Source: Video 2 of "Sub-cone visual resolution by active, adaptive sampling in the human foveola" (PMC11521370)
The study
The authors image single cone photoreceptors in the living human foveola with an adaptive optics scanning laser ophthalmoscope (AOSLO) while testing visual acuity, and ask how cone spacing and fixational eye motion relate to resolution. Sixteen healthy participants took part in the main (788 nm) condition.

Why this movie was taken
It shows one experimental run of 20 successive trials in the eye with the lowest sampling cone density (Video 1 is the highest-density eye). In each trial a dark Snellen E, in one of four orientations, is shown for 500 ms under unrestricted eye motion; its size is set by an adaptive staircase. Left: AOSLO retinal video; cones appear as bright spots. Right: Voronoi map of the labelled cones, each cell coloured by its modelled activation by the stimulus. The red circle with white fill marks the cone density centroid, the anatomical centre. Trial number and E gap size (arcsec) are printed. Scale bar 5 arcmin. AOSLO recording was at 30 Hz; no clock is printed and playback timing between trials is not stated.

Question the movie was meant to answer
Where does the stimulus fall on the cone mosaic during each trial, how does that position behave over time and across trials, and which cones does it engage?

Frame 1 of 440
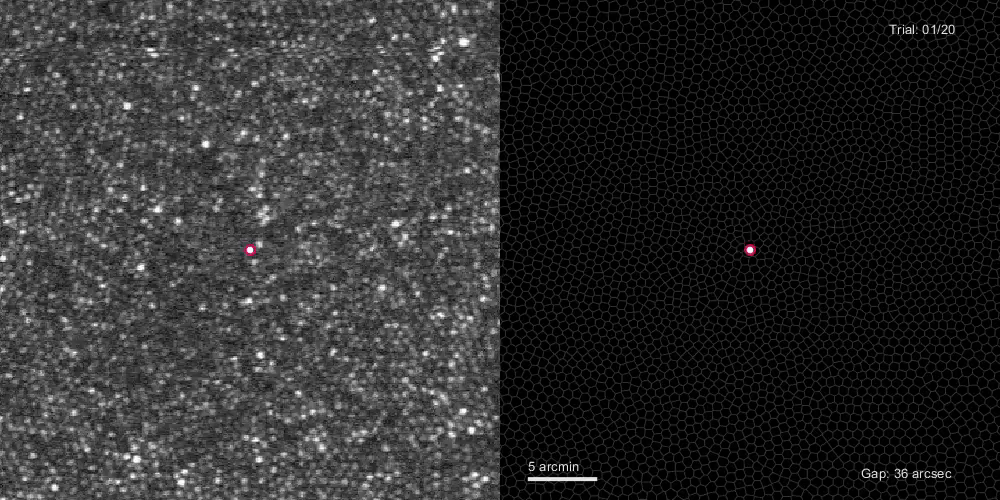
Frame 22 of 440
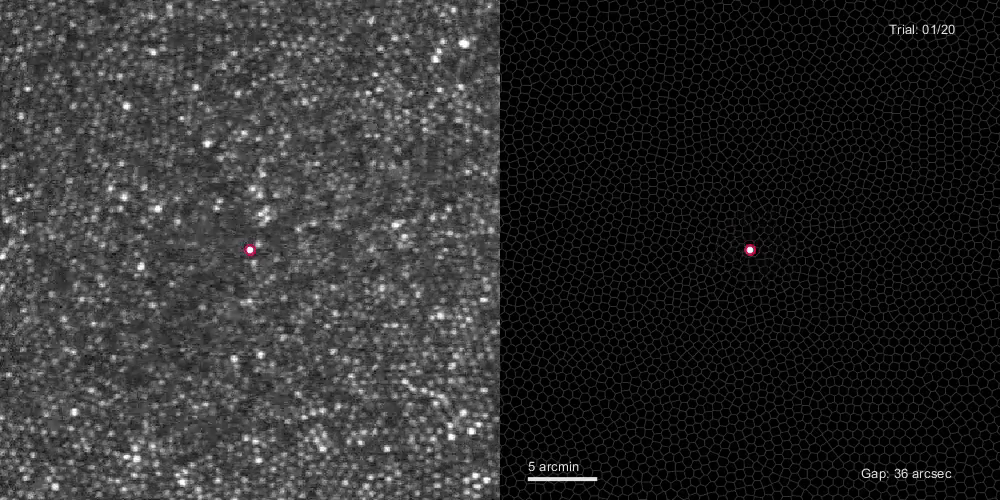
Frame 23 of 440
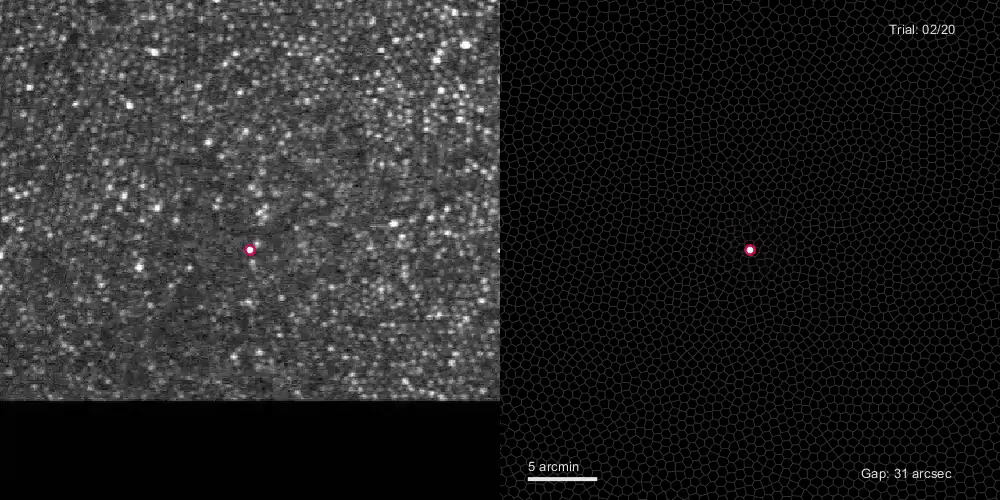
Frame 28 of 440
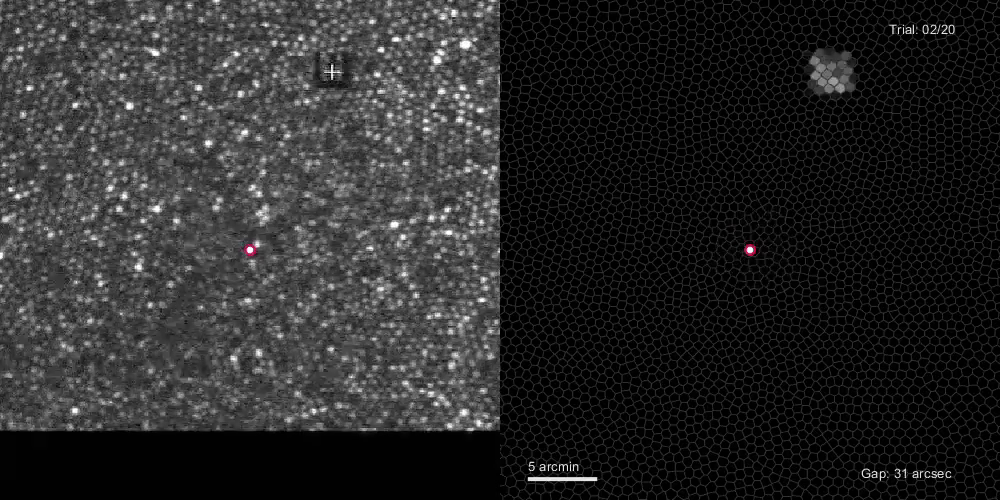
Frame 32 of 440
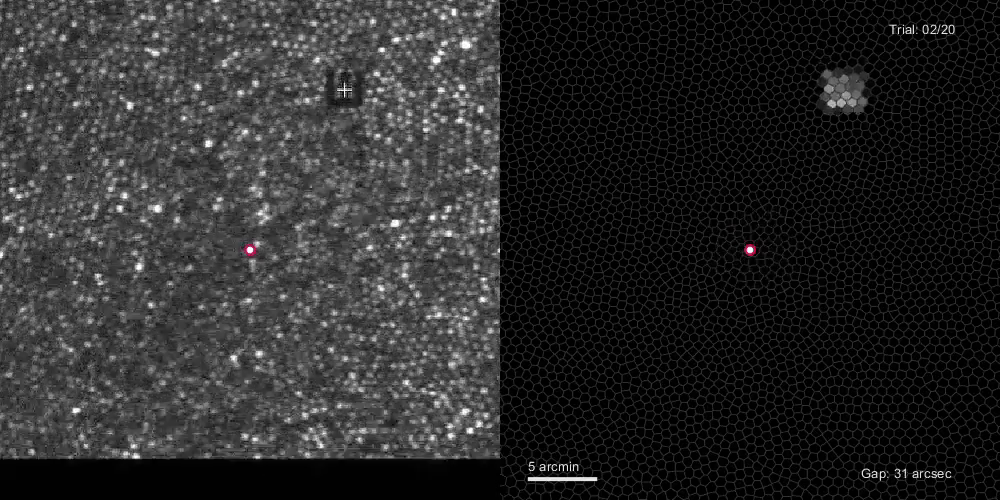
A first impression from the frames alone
Neighbouring cones exchange brightness on different time courses within one run. Seen: A is a landmark in trials 1-7, fades around frames 151-176 and does not regain its prominence after the field sharpens at 287. B, only about 3 arcmin away, is one of the brightest local spots at 226-239. C is inconspicuous early, stands out from about 251 and is bright in trials 14-17. Opposite changes within a few arcmin argue against one shared optical cause. Inference: cones have independently varying reflectance phases, so the bright-spot pattern is a slowly changing fingerprint of outer segments and not a fixed cell property. No link to the stimulus is shown. The reading rests on sampled frames.

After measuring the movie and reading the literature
Neighbouring cones brighten and dim almost independently
In two eyes filmed during a short vision test, the infrared brightness of single foveal cones wandered slowly and almost independently of their neighbours, a known property of cone reflectance that this paper does not discuss.

What cannot be tested here comes first: the movie has no depth, second wavelength, pupil position or clock between trials. So a changing reflectance phase is not shown, and slow pupil drift acting on individually pointing cones is not excluded.

Foveolar cones appear as bright and dim spots. The first reader said that three spots brighten and fade on separate schedules. After each trial was aligned to a common mosaic, one of the three descriptions held fully. Cone A falls from about 7 to 1 local-contrast units between trials 7 and 16 and stays low when the image sharpens. Cone B is bright at the stated time but also before, dims at trials 15-18, and is brightest at trial 20. Cone C is bright in trials 1-3, nearly vanishes in 5-6 and returns, so it was not inconspicuous early. The traces are not reciprocal, so 'exchange' is too strong, and all three are extreme cases.

The milder form is general: 99.7% of 2,321 cones vary across trials beyond within-trial noise. Pattern similarity falls from 0.93 between adjacent trials to 0.71 across the run, and in 1,541 cones of a second eye from 0.90 to 0.63. Neighbours are uncorrelated after local background is removed. Without that step they share a little, r 0.07-0.17 depending on background. Near independence, not full independence, is what was seen.

Remaining local shift explains about 6% of trial-to-trial change. Focus contributes slightly: one of two contrast jumps ties the least similar adjacent pair, but trial separation explains 94% of dissimilarity. Change is present within a trial under one registration field, and it predicts the surrounding trend weakly but in 18 of 18 trials. Cones under the E change no more than nearby ones.

The claim that the pattern is not a fixed cell property is too strong. Stable differences hold 0.82 of the variance against 0.18, 52 of the 100 brightest cones remain so, and only 4 of 232 top-decile cones fell below the median.

The source passages and the eight figures and supplements opened do not report this. It is established biology: PMC3829831 and PMC7985087 say that single-cone reflectance varies in time, and the first ascribes much of it to interference in the outer segment. A possible slower change at the very centre failed its within-trial control. The finding is real, repeated in one other eye, and ordinary.

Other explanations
1. Registration error: large in the unaligned movie (lag-1 r 0.80 against 0.926 aligned). After alignment, remaining local shift explains 5.6% of trial-to-trial change (1.5-13.6%), and a shift-tolerant maximum decays the same way (0.926 to 0.703). A uniform 2 px error alone would lower r to 0.93-0.94, as large as one lag-1 step, so some part of the trial-to-trial step may be registration. About 5% as the main cause.
2. Focus or illumination: r across the two contrast jumps (T13-14, T18-19) is 0.906 and 0.913; 0.906 ties the lowest of 19 adjacent pairs, and dissimilarity rises slightly with contrast and mean-level difference (rho -0.16, -0.18 for similarity). A small real contribution. Contrast adds 0.1% to the 94% of dissimilarity variance explained by sqrt trial lag. About 3% as main cause.
3. Slow pupil or beam drift acting on cones with individual pointing: NOT excluded. It would also give loss of similarity with lag and low neighbour correlation; three components hold 61% of residual variance, inside the 48-83% of simulated independent phase walks, so PCA does not decide. About 12%.
4. Response to the E: squared change exposed minus ring 0.008 +- 0.010 over at most 19 trial steps; A, B, C never covered. Not supported.
5. Noise: excluded as main cause by split-half r.

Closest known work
Nearest opened: PMC3829831. It states that baseline intensity fluctuations of rods and cones were tracked over minutes and hours in earlier work and attributes much of it to interference in the outer segment. Same: single-cone reflectance changing in time. Differs: its own data are evoked by visible light at high speed.
PMC7985087 (opened): 'the reflectivity of individual cones is highly variable both spatially and temporally', citing Pallikaris 2003. Same phenomenon.
PMC8802026 (opened): lists interference, disc shedding, pigment and waveguiding as causes of reflectivity change, and says interference effects change rapidly and are limited by short coherence. Differs: persistent dark patches.
PMC11182324 opened by keyword, references only.
Pallikaris 2003 itself was not opened. PMC3184867, PMC3113600, PMC5695956, PMC6913404 were not in the open collection.
Left as new: only the measurement in foveolar cones of two eyes within one acuity run.

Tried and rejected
Tracing at fixed positions without registration (a check shows why). First within-trial analysis spoiled by stimulus-covered pixels; redone. Two Video 1 runs over-masked and left 4 and 49 cones; redone. E effect not found. Central slowing not found within trials. Full neighbour independence weakened when the local background was not removed.

